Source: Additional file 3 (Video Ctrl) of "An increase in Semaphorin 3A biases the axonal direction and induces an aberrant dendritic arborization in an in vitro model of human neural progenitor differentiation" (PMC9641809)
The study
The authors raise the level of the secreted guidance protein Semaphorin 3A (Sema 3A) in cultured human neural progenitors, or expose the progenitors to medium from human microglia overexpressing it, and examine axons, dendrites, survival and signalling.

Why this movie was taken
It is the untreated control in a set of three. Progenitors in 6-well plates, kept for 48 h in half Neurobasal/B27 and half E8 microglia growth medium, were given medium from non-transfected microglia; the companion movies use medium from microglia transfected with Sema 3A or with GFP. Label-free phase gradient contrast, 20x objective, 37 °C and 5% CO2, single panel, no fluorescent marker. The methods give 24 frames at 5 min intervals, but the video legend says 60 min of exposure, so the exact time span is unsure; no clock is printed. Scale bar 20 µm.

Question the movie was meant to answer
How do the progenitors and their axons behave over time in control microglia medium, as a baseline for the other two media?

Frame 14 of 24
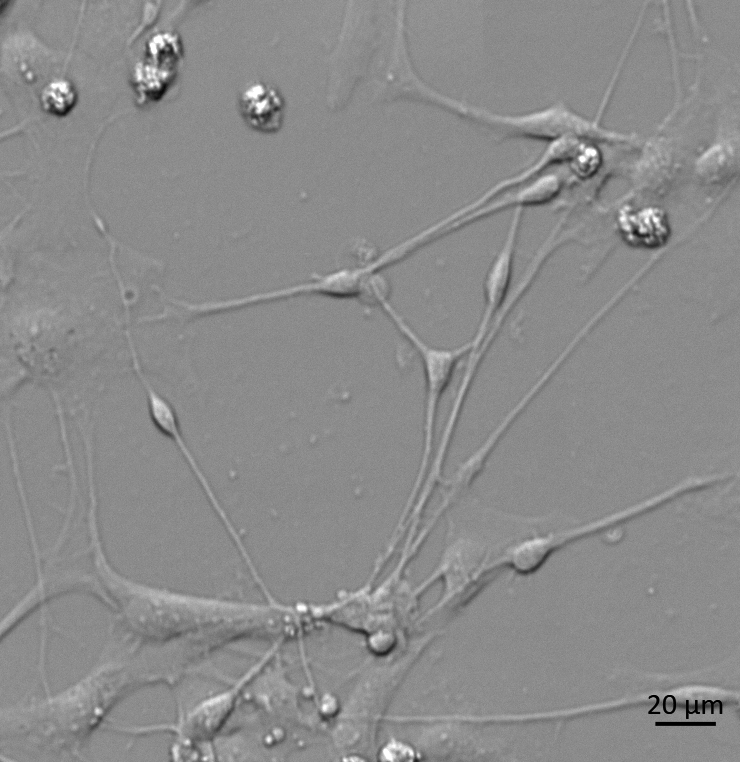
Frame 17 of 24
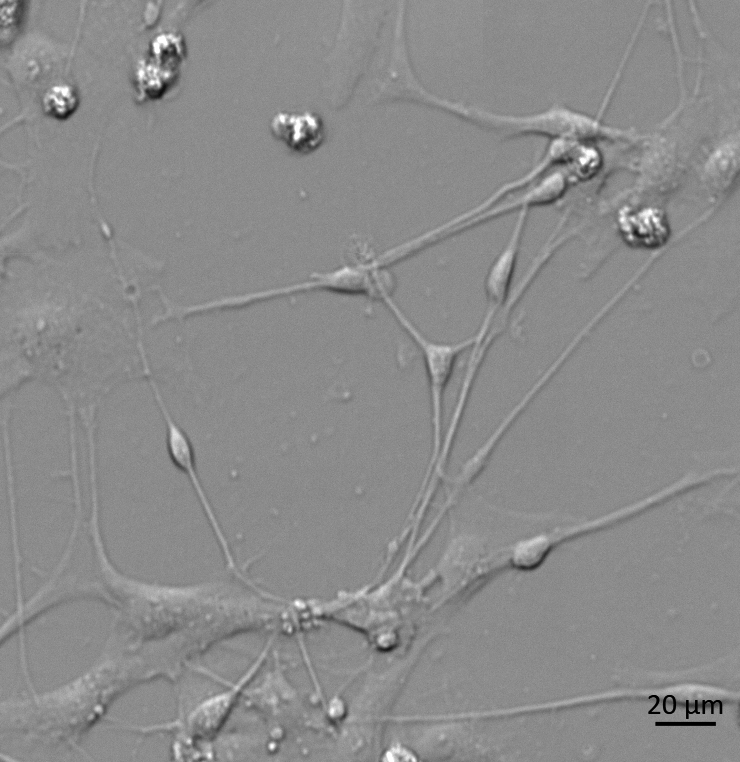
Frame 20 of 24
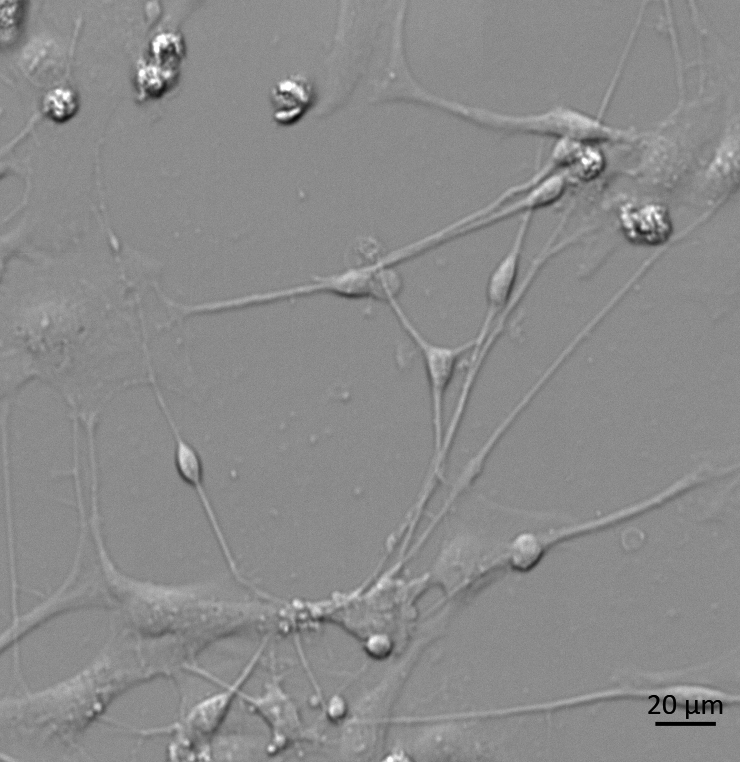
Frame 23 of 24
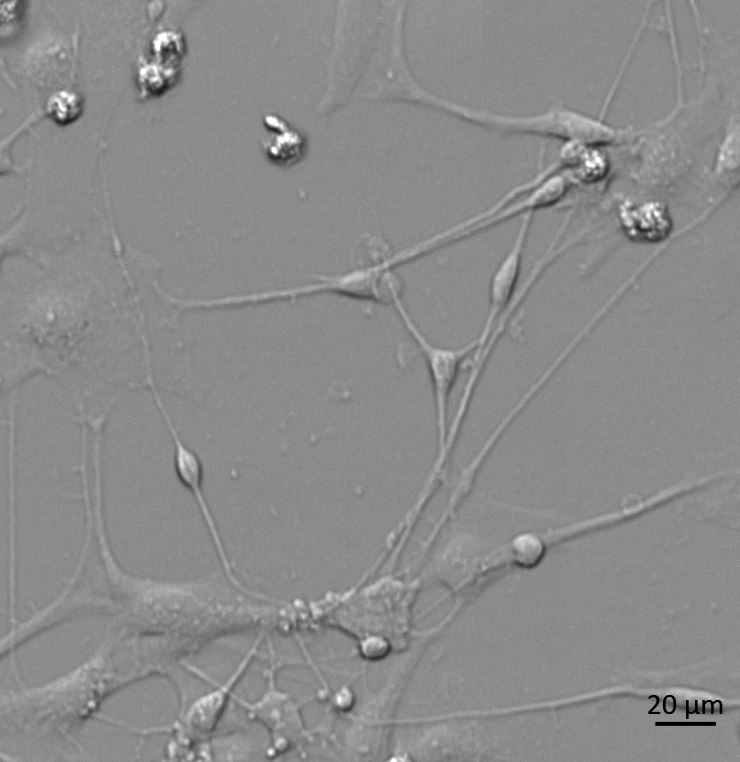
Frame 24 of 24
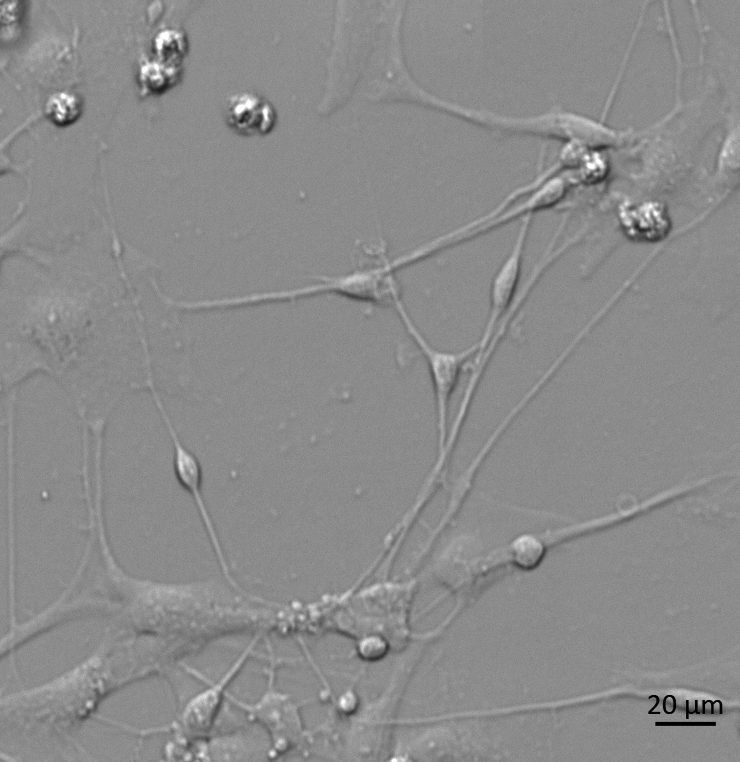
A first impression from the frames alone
Front and rear of a migrating young neuron uncouple: the soma stretches its tail, then the tail follows, while the leading neurite bends onto a flat cell. Seen: from frame 14 to 17 the soma advances about 12 µm while the rear swelling moves only about 2 µm and the process between them straightens. From 17 to 20 both advance together. Over the same frames the leading neurite develops a bend where it meets the flat cell, and the bend slides along the flat cell's edge. Known: migrating neurons alternate leading-process extension with actomyosin-driven nuclear movement. Inference: adhesive zippering of the leading neurite onto the flat cell may shorten its free span and help tow the soma, with a rear adhesion acting as a brake that yields. This goes beyond ordinary nucleokinesis because the pull could come partly from lateral adhesion rather than from a growth cone. Plain myosin contraction or passive recoil of a taut neurite remain alternatives.

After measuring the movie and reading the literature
Neuron body outruns its tail towards fixed contact
In one young human neuron the cell body slides about 12 µm along a shortening front process while its tail briefly lags, and a kink that forms where the process meets a flat cell does not measurably explain the move.

The tests that would settle mechanism (cutting the leading process, blocking myosin or adhesion) cannot be done on this label-free movie. What follows is one neuron and one event.

Young neurons migrate in a stop-and-go manner: a leading process is held in front, the cell body slides along it, and the tail comes loose. The question was whether this neuron's process also zippers sideways onto a flat cell and hauls the soma.

The front-rear uncoupling is there. After stabilisation, the soma advances 12.2 µm over frames 14-17 while the rear swelling moves 2.8 µm; both then advance 5.8 and 5.2 µm over frames 17-20. The tail lengthens by about 9.5 µm and stays long. Against the first description, the swelling had already moved 6.1 µm in frames 12-15, the tracks jitter by up to 3 µm, and tail straightening is slight and temporary.

The bend is real but misdescribed. It does not slide along a fixed edge: it stays near the bead cluster until frame 14, jumps off the old edge by frame 17 and then holds. Faint filopodia precede it and a flat-cell lamella advances about 6 µm, but only 1 µm of that by frame 15, when the bend jumps most. Whether the flat cell captures the process is therefore open.

The towing idea is not supported. The soma had advanced 8.5 µm before the jump and moved 5.8 µm after the bend stopped. A process of fixed length can tow the soma only by the growth of its detour through the bend: 0.3 µm over frames 14-17, or 1.7 µm if frames 12-16 are chosen, against advances of 12 and 15 µm. The process instead shortened by about 13 µm. Ordinary somal translocation fits; elastic recoil remains possible. Against my reading, bend and soma peak together at frame 15 (r=0.59 at zero lag), and process hidden beyond the beads could slide.

The paper pictures this neurite in Fig. 4B, one of three boxed as axonal retraction. Here about 85% of the shortening in frames 7-24 comes from the soma end; a soma-to-axon-edge distance cannot separate the two. Fig. 4B also labels this field Sema 3A and the Sema 3A file's field Ctrl. Which label is right is unknown, so treatment should not be assumed.

Soma translocation and shaft zippering are well documented. What is left as new is one kink event beside a flat cell, with one look-alike seen by eye in the GFP movie.

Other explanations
1. Lateral zippering tows the soma (reader's idea): against it, detour change of 0.3-1.7 µm, soma onset first, motion after the bend stops; for it, lag-0 correlation and a shared peak at f15. About 8% as main driver.
2. Passive recoil of a taut process: for it, straight shaft and slowing as chord falls (93.6 to 60.4 µm, f7-24); against it, speed rises f12-15, though release of a rear adhesion could do that. About 15%; only a cut or inhibitor would decide.
3. Axon retraction, as the paper reads this process: in f7-24 chord falls 33.2 µm, of which 28.3 µm is soma advance and 4.9 µm bead movement toward the soma. So about 85% comes from the soma end in this neurite. As mainly tip withdrawal, about 5%.
4. Drift or registration: early drift of about 28 px is real, but residuals are about 1 px after f5. Under 2%.
CAUSE OF THE KINK (separate question, open): capture by the flat cell (for: filopodia before, lamella at the kink; against: the lamella mostly follows the bend jump); the neuron's own side branches gripping the substrate or flat cell; or passive swing of the shaft (59 to 65 degrees). Not resolved.

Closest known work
Nearest: PMC7490296 (opened), review of forces in neuronal migration: saltatory soma translocation from leading-process tension, reduced rear adhesion and nuclear forces. Same as the main event; the passages read show no kink at a flat cell.
PMC11790904 (opened): leading-process extension raises membrane tension and triggers rear actomyosin; same two-step movement, in olfactory interneurons, no lateral contact.
PMC5478281 (opened): axon shafts zipper by adhesion against tension, and lateral shaft protrusions can attach to and pull on nearby axons; axon-axon, no soma towing in the passages read.
PMC8843091 (opened): retrograde zippering of a neurite shaft toward the cell body in C. elegans; same direction of travel, neurite on neurites, in vivo.
PMC7118143 (opened): human iPSC-derived neurons migrate in vitro; one passage read.
PMC3062553, PMC4289176 (abstract openings only): adhesion release near the soma; leading-process actomyosin.
Left as new: one kink event beside a flat, unidentified cell during soma translocation; no mechanism.

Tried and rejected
Whole-frame phase correlation was unreliable because moving cells dominate it, so speck voting was used. A first soma tracker based on local energy was off centre early and was replaced by a bright-pixel centroid. Traced contour length overestimates (stair-step path), so two-segment lengths were used for the detour test. The lamella-edge detector is unreliable at x=225 after f17, where the neurite crosses; x=210 was used. Bend-soma correlation has one main event and cannot establish cause. My first reading, that the flat cell captures the process, was dropped to a possibility because the edge advanced only 1 µm by the frame of the bend jump. Searches for glial capture of a neurite shaft gave no direct match. Not done: tracking other cells, the other two boxed neurites, or tail lag in the other movies.

